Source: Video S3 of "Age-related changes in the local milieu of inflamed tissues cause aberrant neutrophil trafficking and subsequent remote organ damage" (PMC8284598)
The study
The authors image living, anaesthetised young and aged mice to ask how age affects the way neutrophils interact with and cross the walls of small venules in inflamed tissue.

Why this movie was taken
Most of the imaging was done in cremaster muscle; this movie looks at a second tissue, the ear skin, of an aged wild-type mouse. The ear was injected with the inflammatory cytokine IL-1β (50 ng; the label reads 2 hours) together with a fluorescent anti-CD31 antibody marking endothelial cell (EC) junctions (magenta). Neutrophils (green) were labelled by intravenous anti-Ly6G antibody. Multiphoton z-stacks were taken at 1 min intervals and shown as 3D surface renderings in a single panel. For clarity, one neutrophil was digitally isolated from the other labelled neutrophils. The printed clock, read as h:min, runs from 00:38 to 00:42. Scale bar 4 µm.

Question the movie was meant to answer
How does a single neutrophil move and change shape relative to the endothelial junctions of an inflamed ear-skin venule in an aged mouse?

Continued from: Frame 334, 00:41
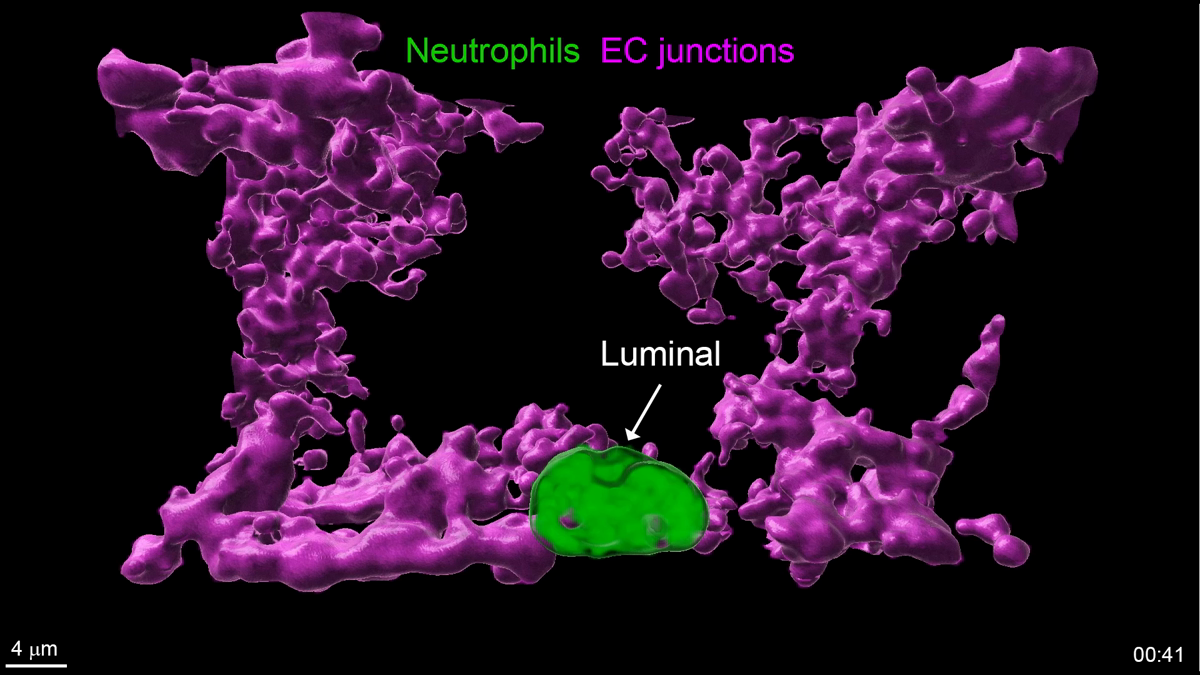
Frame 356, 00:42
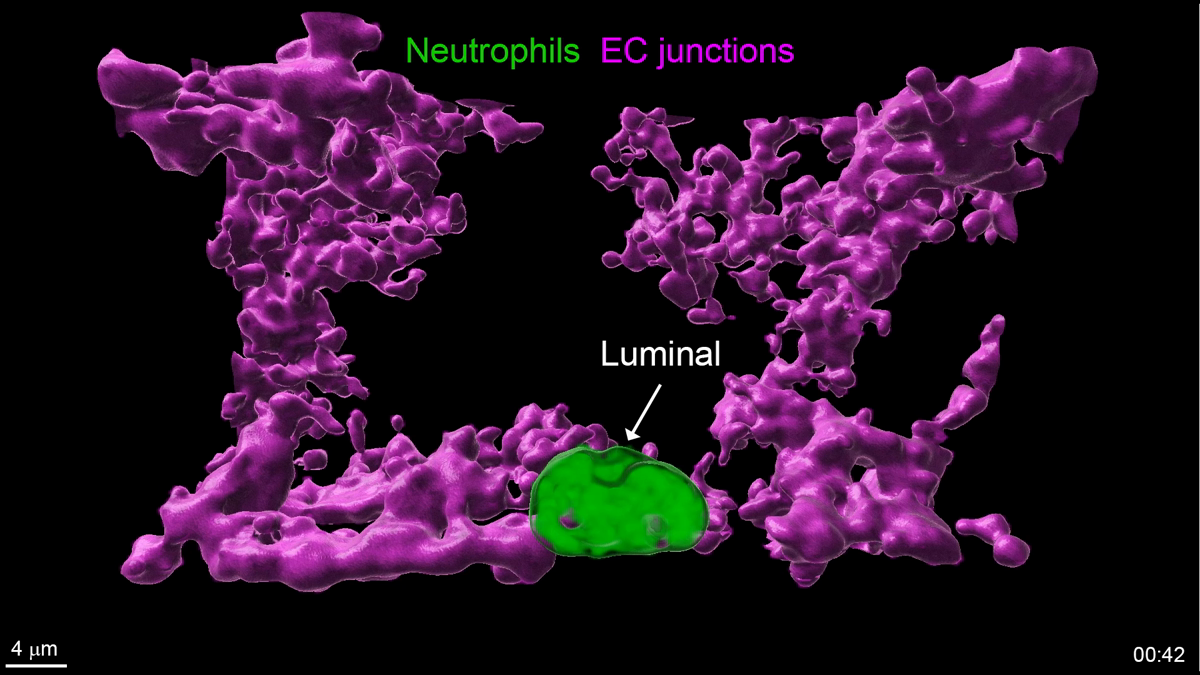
The neutrophil and the endothelial junctions show no change, although the clock has moved to 00:42. The cell keeps exactly the same compact outline on the luminal side, and every CD31 surface matches in fine detail. CD31 outlines altered throughout the wall at each earlier new stack, so this is one stack shown under two clock times, either the 00:41 stack held over or the 00:42 stack shown early, not a cell that has stopped moving. It therefore gives no evidence of firm arrest, stable adhesion or a halt in junction repair, and it makes my "about three minutes" for the return uncertain by roughly a minute.

What the movie supports is a neutrophil that partly breached the endothelium, drew its subendothelial part back and ended on the luminal side. Whether it later detaches into the blood, crawls on or tries again, and whether the junction reseals, remains unseen. One cell also cannot show an effect of age.

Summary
In inflamed venules, neutrophils adhere to endothelial cells and squeeze out between them, but a cell that has partly crossed can also withdraw. At 00:38 this Ly6G-labelled neutrophil straddled a broken CD31 strand, with a rounded dome in the lumen and a thin, folded part marked subendothelial by the authors. The long 00:38 section shows one stack from changing angles, so only later stacks show movement. By 00:39 most of the visible cell was a broad luminal mass, with a small lobe left at its base. By 00:40 that lobe had become a tapered end, and by 00:41 the cell was a compact oval labelled luminal. The 00:41 and 00:42 clock times share one stack, so the return took about three to four minutes at most. Actomyosin contraction probably drew the rear through the opening, and integrins probably held the cell to the wall afterwards, but neither was labelled. Detachment into the blood and junction resealing were not shown.

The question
The neutrophil moved from a position across the endothelial junction back to the luminal side, consistent with the authors' "Reverse migration" label. It changed from a two-part shape to a large rounded body, then a wedge, then a smooth oval. The movie answers clearly for overall direction and shape: compare the last 00:38 view with 00:39 and 00:41, which share nearly the same angle. It answers partly for the junction, because CD31 surfaces changed throughout the wall and the cell hid much of the crossing site. The movie begins with the cell already straddling, so its outward entry is unseen. One cell in one aged mouse cannot show an effect of age.

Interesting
1. After its rear came free, the neutrophil lay about 3 µm further along the wall, and the CD31 arm beside it reached about 6 µm further, under the cell's edge. The cell may crawl away while the junction closes. Confidence is low for both, because the arm advanced further than the cell's rear retreated, so some of it was probably hidden before. Longer imaging with a VE-cadherin reporter, with and without integrin blockade, would test both.

2. CD31 pieces showed at the neutrophil's base in every stack, though they cannot be traced as the same pieces. At 00:38 the apparent island was the tip of a branch rising from the ridge beneath the cell, which favours endothelial junction and suggests a crossing where several borders meet. Later pieces could also be endothelial membrane dragged along, or CD31 on the neutrophil itself. Confidence is moderate for the branch, low for the later pieces. Endothelial-restricted membrane reporters or neutrophils lacking CD31 would separate these.

3. The luminal dome was prominent before the rear withdrew, and the rear tapered last, suggesting a cell polarised toward the lumen. Confidence is moderate for the shape sequence, low for polarity. F-actin and myosin reporters could test this, and myosin inhibition should slow rear withdrawal. The visible area nearly doubled at 00:39 and then fell by about a third, which a whole-cell volume marker would show to be real or a rendering effect.

